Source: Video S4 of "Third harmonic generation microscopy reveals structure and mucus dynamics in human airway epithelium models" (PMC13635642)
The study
The authors use third harmonic generation (THG) microscopy, excited at 1,300 nm, to image human bronchial epithelium grown at an air-liquid interface, together with the mucus lying on it.

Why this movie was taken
To follow an osmotic treatment over time. The culture is from a cystic fibrosis patient (ΔF508; which of two donors is not stated here). A nebulizer applies 6% NaCl containing the dye sulfo-cyanine5 (Cy5) to the apical side. Left, grey: label-free THG, which arises at optical interfaces and heterogeneities such as those in mucus, debris and cells. Right, green: Cy5 fluorescence, marking the applied solution. Top: maximum intensity projections seen from above; bottom: matching orthogonal (vertical) views. The z-step is 4 µm. The printed clock runs from -4.3 min ("Before nebulization") to 29.0 min. Height and lateral drift caused by the nebulizer were corrected. Scale bars are drawn, but their length is not given in the text available.

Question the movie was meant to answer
Where does the applied solution go over time, and does the movement of the mucus change or not?

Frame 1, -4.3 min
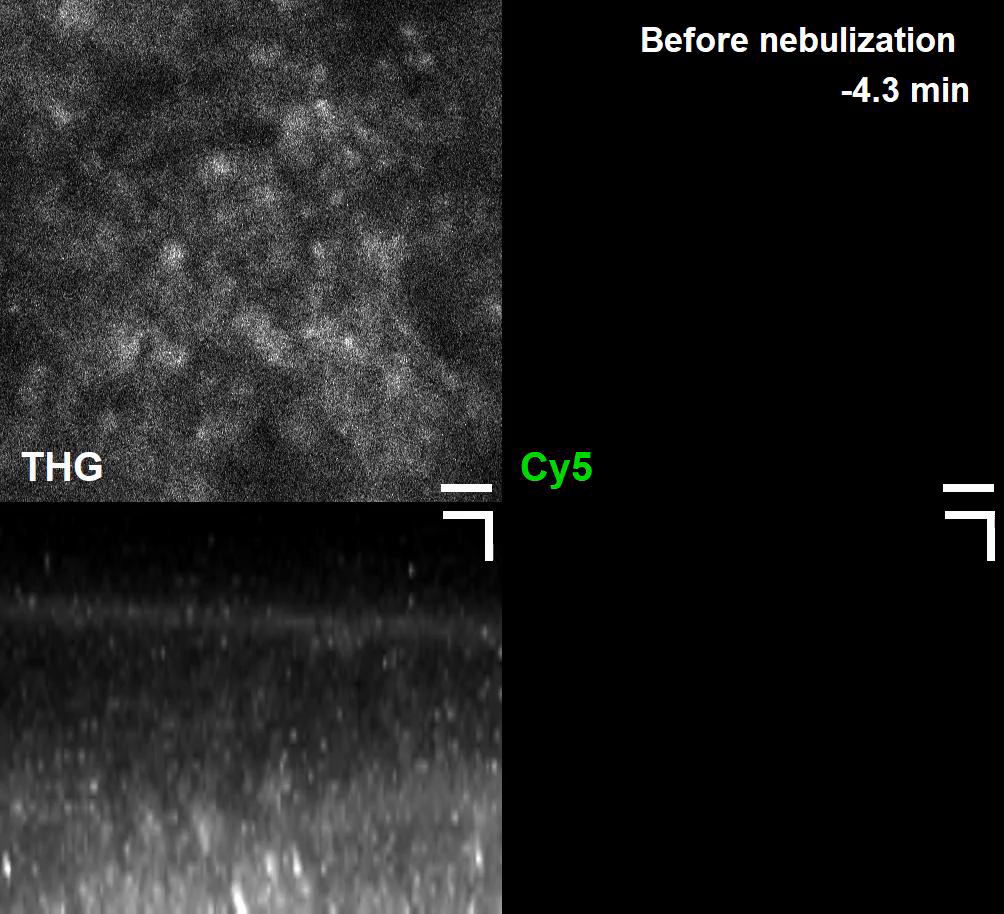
This culture rebuilds the airway surface of a person with cystic fibrosis: a bronchial epithelium, typically of ciliated, secretory and basal cells, with its own mucus facing the air. In healthy airways, CFTR helps the cells secrete chloride and bicarbonate, water follows, and cilia beating in a thin periciliary liquid carry the hydrated mucus gel along. ΔF508 CFTR misfolds and few copies reach the apical membrane, so mucus tends to become concentrated, sticky and hard to transport. Nebulized 6% NaCl, several times saltier than plasma, should draw water from the cells and the basal side into this layer. Cy5 will track where the applied solution goes, though not the water the cells release.

Before treatment, the mucus already forms a deep layer. In the vertical THG view, a thin, nearly flat line probably marks its boundary with air; below lies a weakly scattering band dotted with bright particles, probably debris or shed cell material held in the gel, and then the strongly heterogeneous signal of what is probably the epithelium, without a sharp border between them. The absence of Cy5 signal gives a clean baseline. One frame cannot show whether the mucus is moving; the particles and patches can serve as tracers in later frames.

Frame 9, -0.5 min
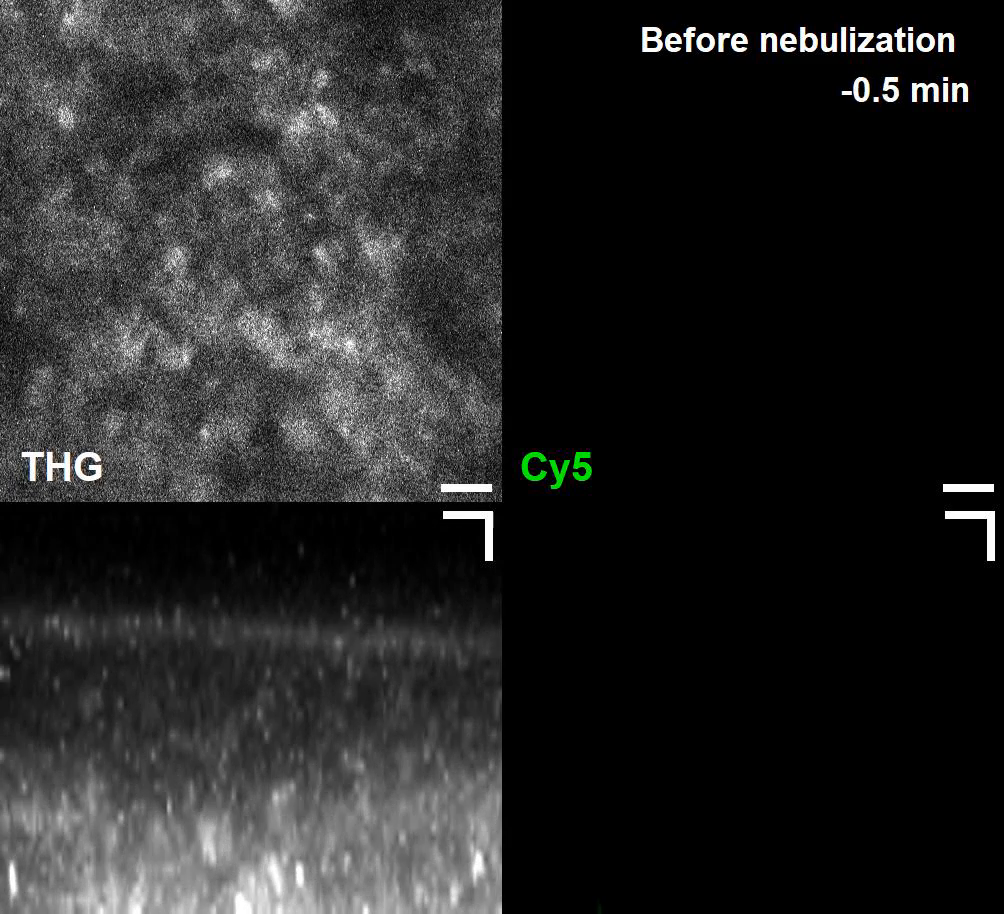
The mucus is at rest, and the culture neither gains nor loses mucus over almost four minutes. The air-facing boundary and the deep structures sink together by about a quarter of a scale bar, so the layer keeps its depth; this looks like residual sample drift rather than drying or fluid absorption. Cy5 remains essentially absent.

Seen from above, the THG patches keep their arrangement and shift by less than a tenth of a scale bar, no more than the deep structures do. In the vertical view, the larger bodies in the weakly scattering layer also stay above the same deep structures. Mucus from the lower to the middle of the layer is therefore not being transported at a rate this movie can detect, which fits the concentrated, sticky mucus expected in cystic fibrosis. Weak ciliary drive could add to the stasis, but beating is too quick to resolve here. Just under the air boundary there are few reliable tracers, so slow creep there remains possible.

I should correct my earlier suggestion that the fine bright specks are tracers: they do not persist from one time point to the next, and similar ones appear above the air boundary, so many are probably noise.

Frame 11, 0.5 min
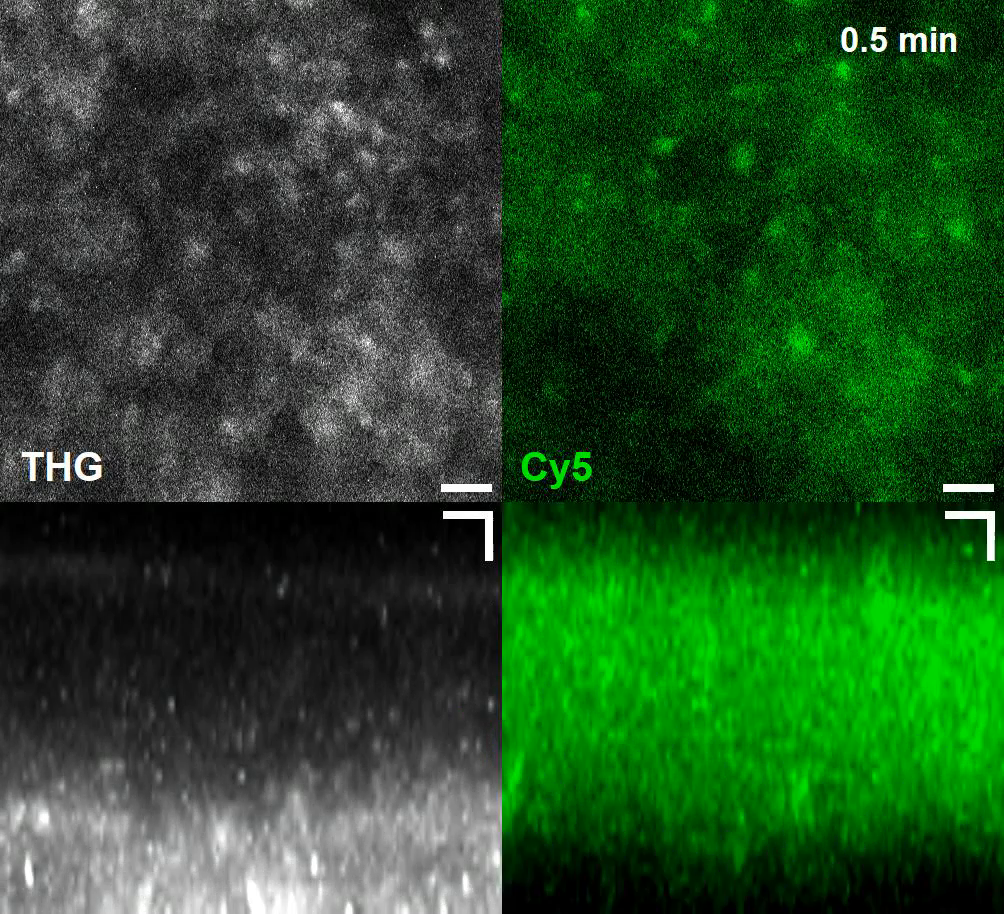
The saline reaches the mucus and spreads through nearly its whole depth within about half a minute. Cy5 first occupied a band around the air boundary, deeper on one side, and now extends down to the top of the probable epithelium. A small dye passes easily through the pores of a mucus gel, so diffusion, perhaps with deposition flow, could explain this speed. Cy5 fades near the strong THG zone, as expected if tight junctions hold it back, though axial blur leaves the exact limit uncertain.

The airway surface layer has also thickened: its air boundary has risen while the deep zone has stayed near its level. Most of this is probably added liquid, with an osmotic contribution possibly starting. The layer's weaker THG fits dilution and smoother optical contrast.

From above, Cy5 is patchy, suggesting uneven delivery or penetration. Many THG patches shift together, which is more likely residual displacement than mucus transport.

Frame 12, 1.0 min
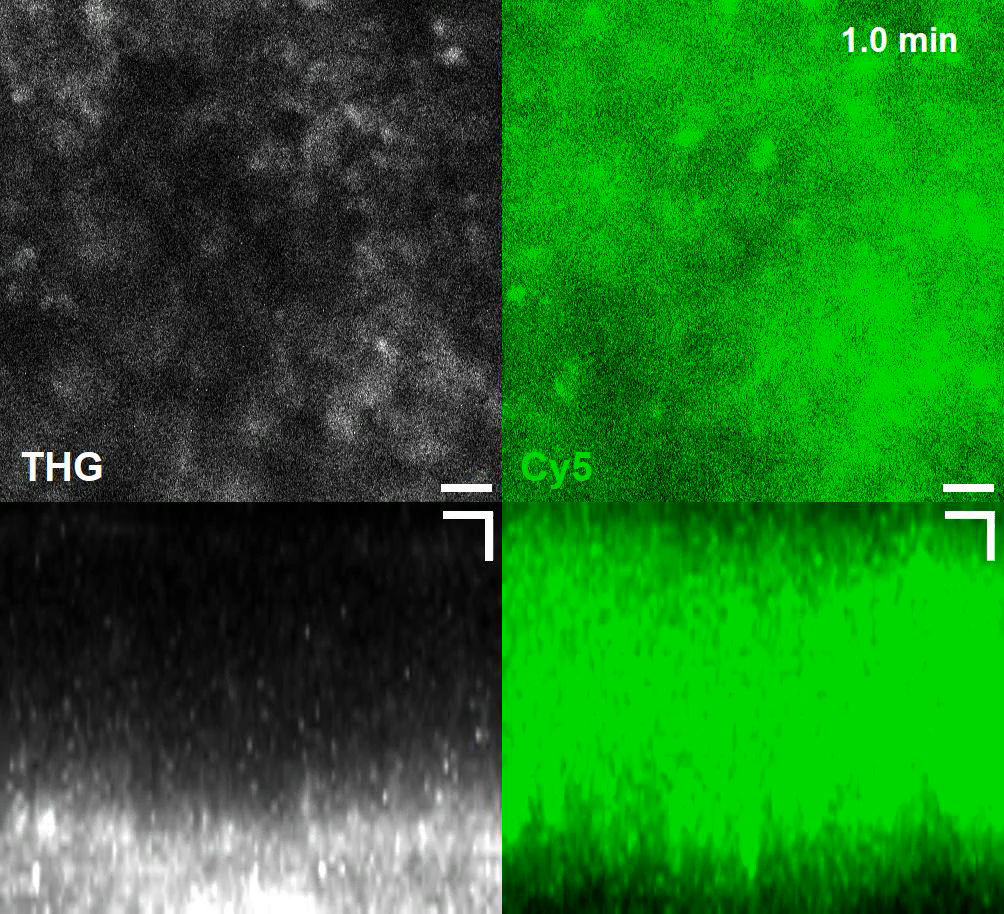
The mucus has begun to move over its base while the layer is still taking up saline. Persistent Cy5-rich spots and THG patches travel together by about a third of a scale bar in half a minute, whereas the deep structures shift the same way by only about a tenth. Part of the shift is thus displacement of the whole sample, but the larger part is mucus sliding relative to the epithelium, a change from the stillness before treatment. Added liquid flowing across the surface or pushed by the aerosol could drag it, and loosened adhesion could let cilia drive it; the movie does not separate these.

Cy5 rises to the top of the display range through most of the mucus, so gradients inside it can no longer be read. Dye also reaches further up, and the THG air boundary has almost left the view, so the liquid is still deepening, probably mainly from continued deposition, with osmotic water adding an unknown share. The upper mucus scatters even less, consistent with dilution.

Cy5 now overlaps the top of the strong THG zone in uneven tongues. Dye probably fills gaps in dense mucus or hollows between apical surfaces; entry between cells is possible, but axial blur and brighter signal could also push this edge down. Coverage from above remains uneven.

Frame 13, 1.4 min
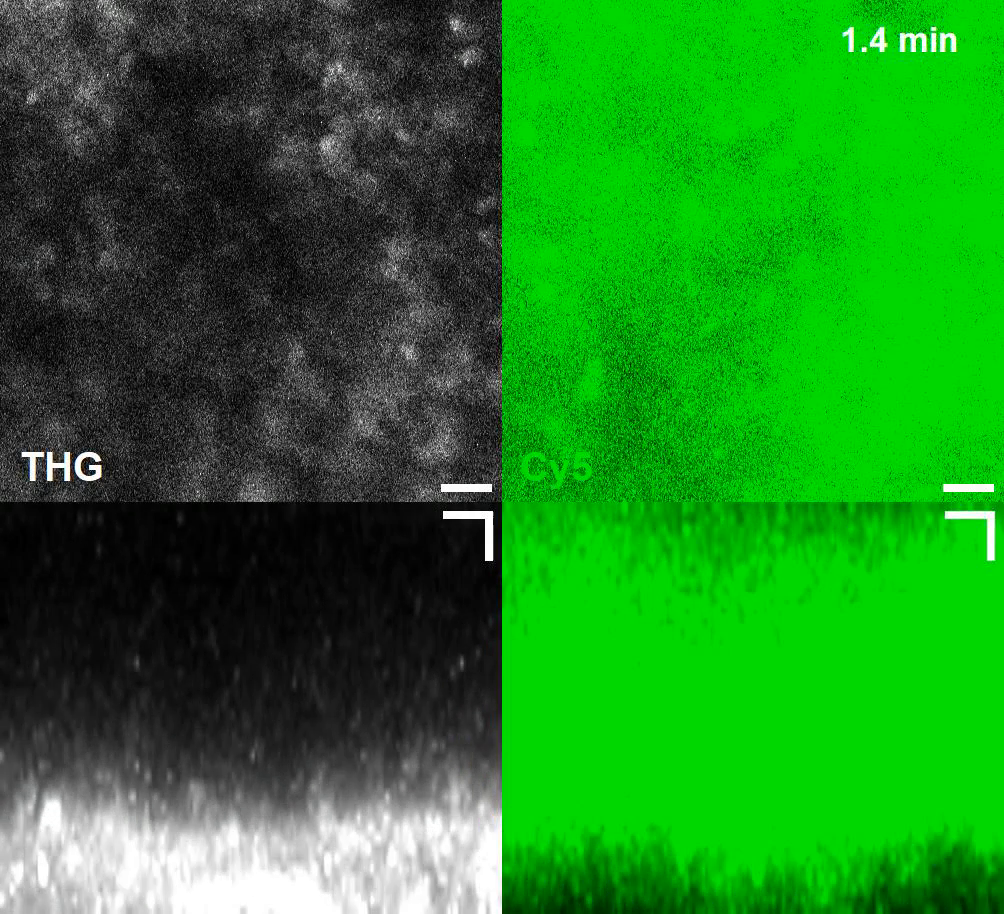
The mucus keeps sliding over its base while the airway surface layer is still accumulating saline. THG patches move about a third of a scale bar in half a minute, more than twice the simultaneous shift of the deep structures, so residual sample displacement explains only part of it. The movement follows delivery of liquid so closely that liquid flow is a likely early driver, though reduced adhesion after hydration is also possible.

The dye is not advancing downward as fast as it brightens. Cy5 reaches the display maximum through almost the whole layer and the view is nearly filled to its upper edge, so the liquid is still deepening or the dye is at least more concentrated there. The lower Cy5 limit moves down only modestly and broadly follows the top of the strong THG zone, deeper where that zone dips and shallower where it rises. This favours dye resting against a barrier, probably dense mucus or the epithelial surface. The earlier tongue no longer stands out, which weakens the case for a local path between cells.

The deep zone scatters more strongly and its edge lies slightly higher, but structures inside it have risen too. Cell shrinkage could contribute, but changed light transmission and residual drift are equally possible. From above, the Cy5-poor area is filling in.

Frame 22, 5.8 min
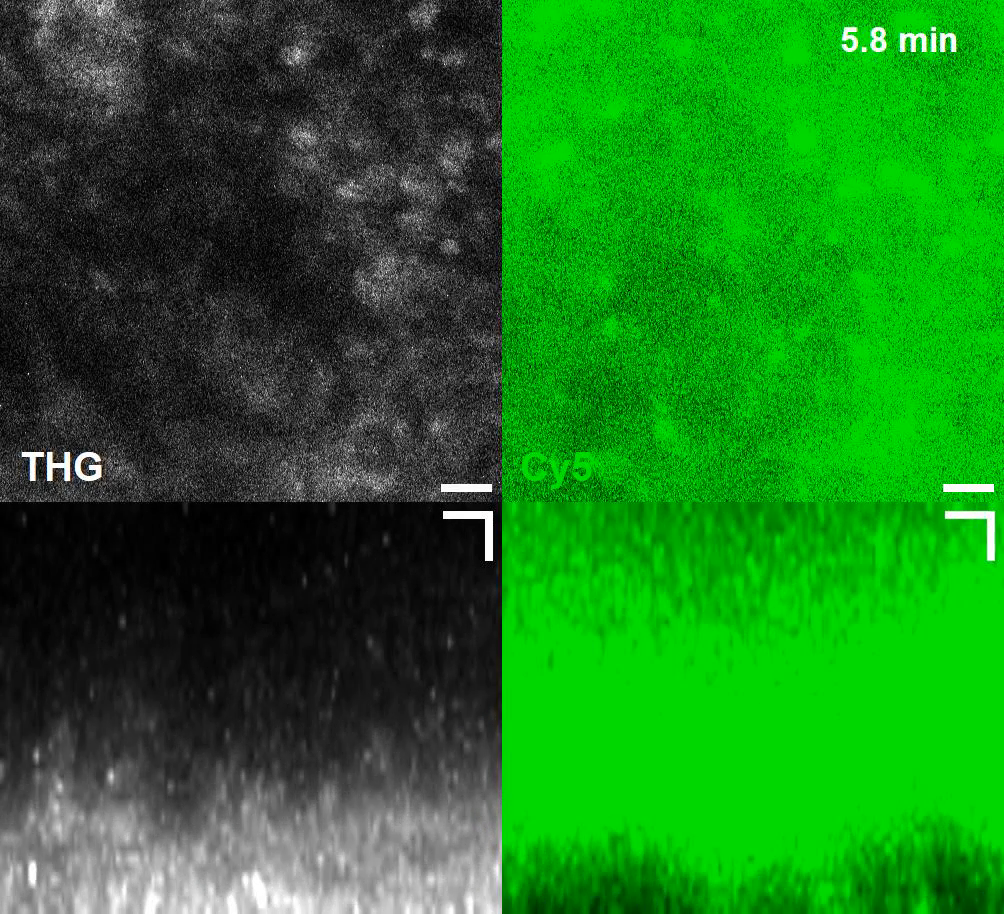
The mucus is now clearly being transported over a fixed epithelial base. THG patches and Cy5-rich spots travel the same way together, by more than one scale bar over the interval, while the deepest structures stay within a fraction of a bar and do not follow. Relative to them the mucus advances about 0.3 scale bars per minute, whereas it lay still before treatment. Hydration may have loosened its hold on the cells so that cilia can move it, or flow in the added liquid may be carrying it; the driver is not visible.

The airway surface layer has passed its dye peak and has probably begun to dilute its saline. Cy5 kept brightening and reached its deepest extent at about 2.4 min, then faded slowly: its lower limit retreated toward its 1.4 min level and the dimmer uppermost zone widened. A falling dye supply with osmotic water entering from the epithelium would do this; bleaching or dye spreading out of view could too.

Ragged clouds of weak THG stand out above the dense zone and slide sideways with the flow. They are probably uneven mucus carried along; average THG at their height has not risen, so they do not by themselves show swelling. The deep zone dims again, which weakens my suggestion that cell shrinkage caused its earlier brightening. Cy5-rich spots stand out as the background fades, perhaps dye held by mucus clumps or cell debris.

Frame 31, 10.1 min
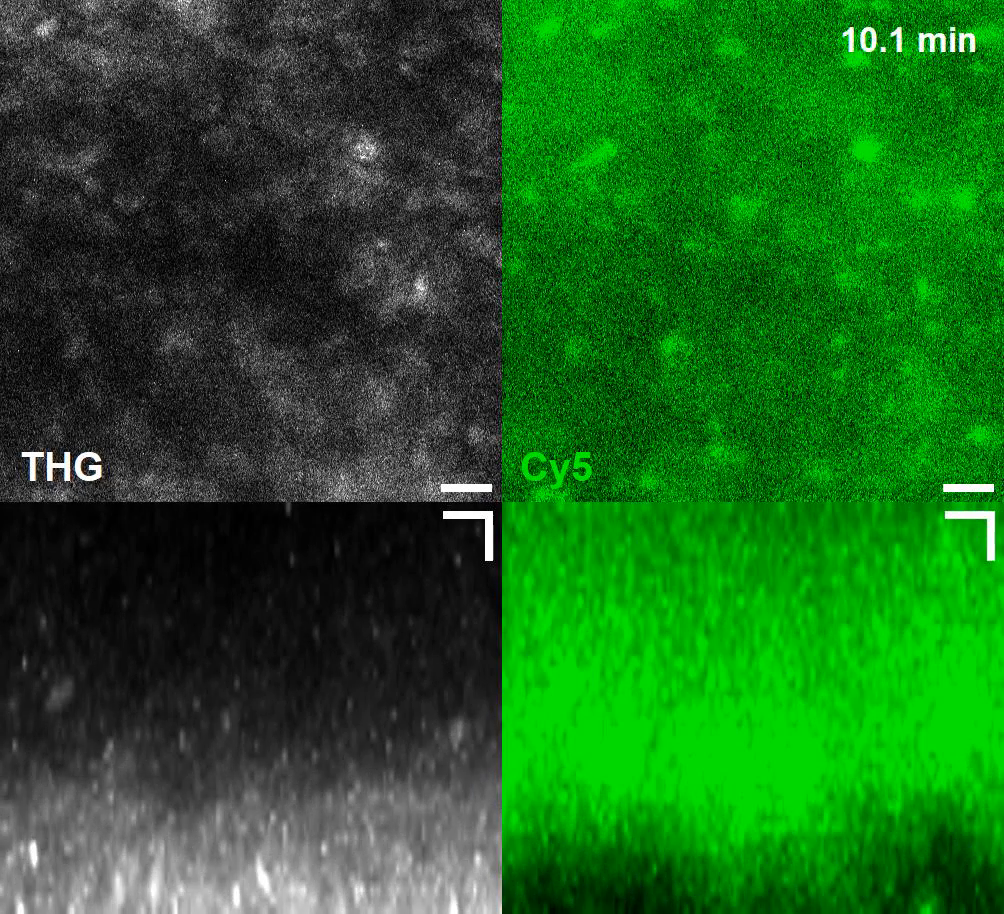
The mucus keeps moving sideways over a nearly stationary base, somewhat more slowly than before. Cy5-rich spots move steadily together, by about one scale bar or a little less or more, roughly 0.2 bars per minute. At least two coincide with THG-bright bodies, probably mucus clumps or cell debris that retain dye. In the vertical view, particles above the strong THG zone move the same way, while the brightest deep structures stay almost in place. Ciliary beating could drive this slow transport, but flow left in the added liquid could as well, and slowing after the saline arrived fits the latter.

Cy5 keeps fading throughout the layer: the part at the display maximum shrinks from above and below, leaving the strongest signal just above the probable epithelium. Osmotic water could be diluting the dye, but bleaching or dye loss remains possible, and the retreating lower limit partly reflects dimming and a slight lift of the base.

The ragged THG clouds above the dense zone have largely gone. The visible sliding makes transport along the surface the simplest reason, though dispersal by hydration could add to it.

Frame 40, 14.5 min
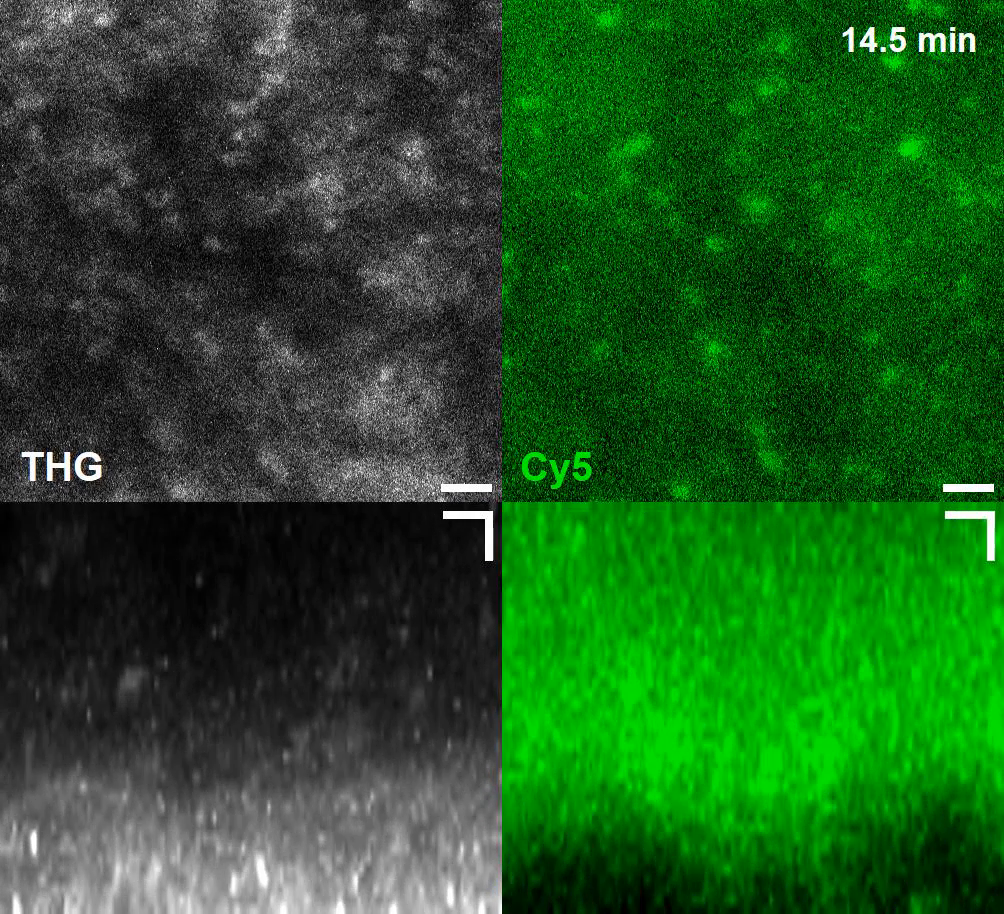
The mucus is shearing rather than sliding as one sheet, and its lower part is slowing. A THG-bright body well above the probable epithelium advances steadily by about 1.4 scale bars. Cy5-rich spots move the same way at different speeds, the slowest covering about a third of a bar and the faster ones almost a full bar, on average about a third less than in the last interval, while the deepest bright structures stay put. Anchored, sticky lower mucus beneath a more hydrated upper layer could behave this way. Flow in the overlying liquid may be pulling on it; slow ciliary drive remains possible, but the movie does not show beating.

Saline dye is evening out: almost no saturated Cy5 remains, yet the uppermost region dims little. Upward spreading or a deepening layer fits this better than uniform bleaching alone, though earlier saturation prevents a firm comparison.

A THG-bright, strand-like group with matching Cy5 spots becomes visible, probably condensed mucus, and faint THG clouds return just above the dense zone. Incomplete dispersal or mucus carried in could explain both.

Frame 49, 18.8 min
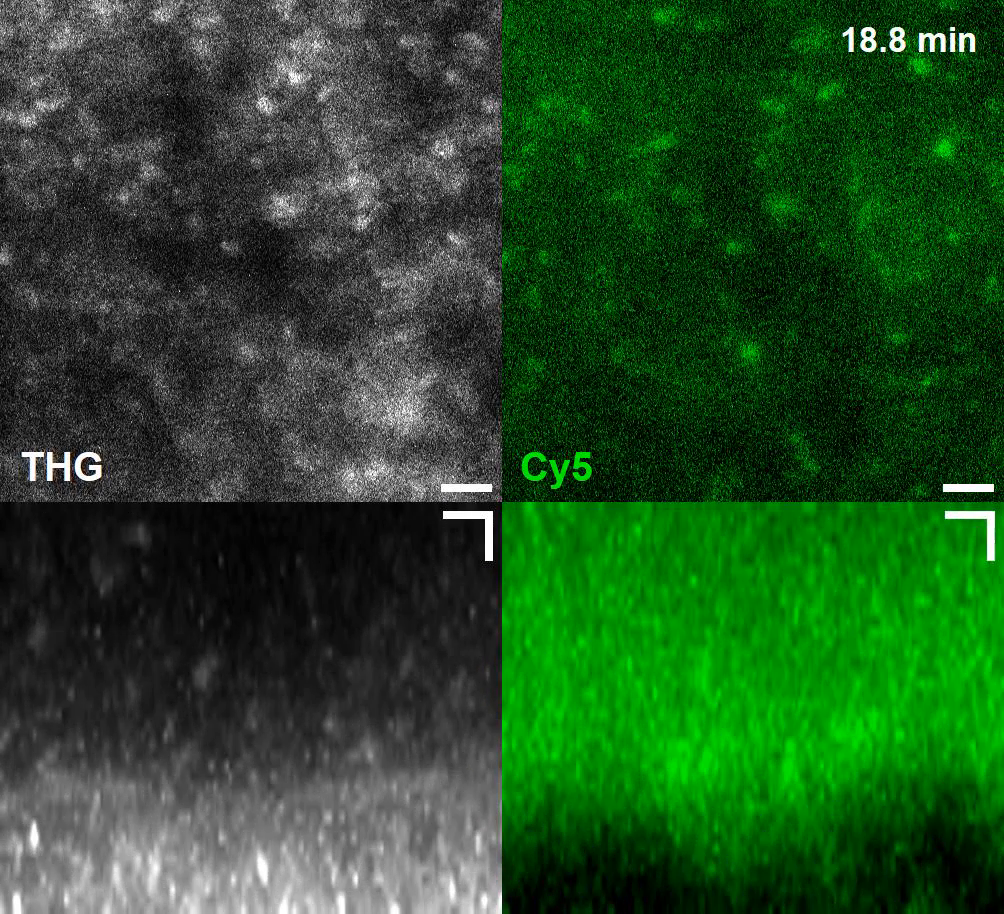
The mucus keeps shearing, and the difference between depths is growing because the lower part slows while the upper part does not. The THG-bright body well above the probable epithelium travels about 1.5 scale bars, essentially its earlier pace, but the tracked Cy5-rich spots now cover only about 0.4 to 0.7 of a bar, and the deepest bright structures stay anchored. The spots probably sit in stickier mucus near the base; weaker drive or firmer adhesion could hold them back. The hydrated upper gel may be decoupling from them, with its driving force still unknown.

Cy5 continues to fall in the lower layer while the uppermost liquid holds nearly steady, so the vertical gradient is flattening. Upward diffusion and osmotic dilution fit, though bleaching may add to the loss.

Several spots now match rounded THG bodies that have become brighter, which strengthens the case for dye-retaining clumps or shed cells. They brighten in place while moving, perhaps because refractive contrast with the diluting liquid rises, or because focusing improves.

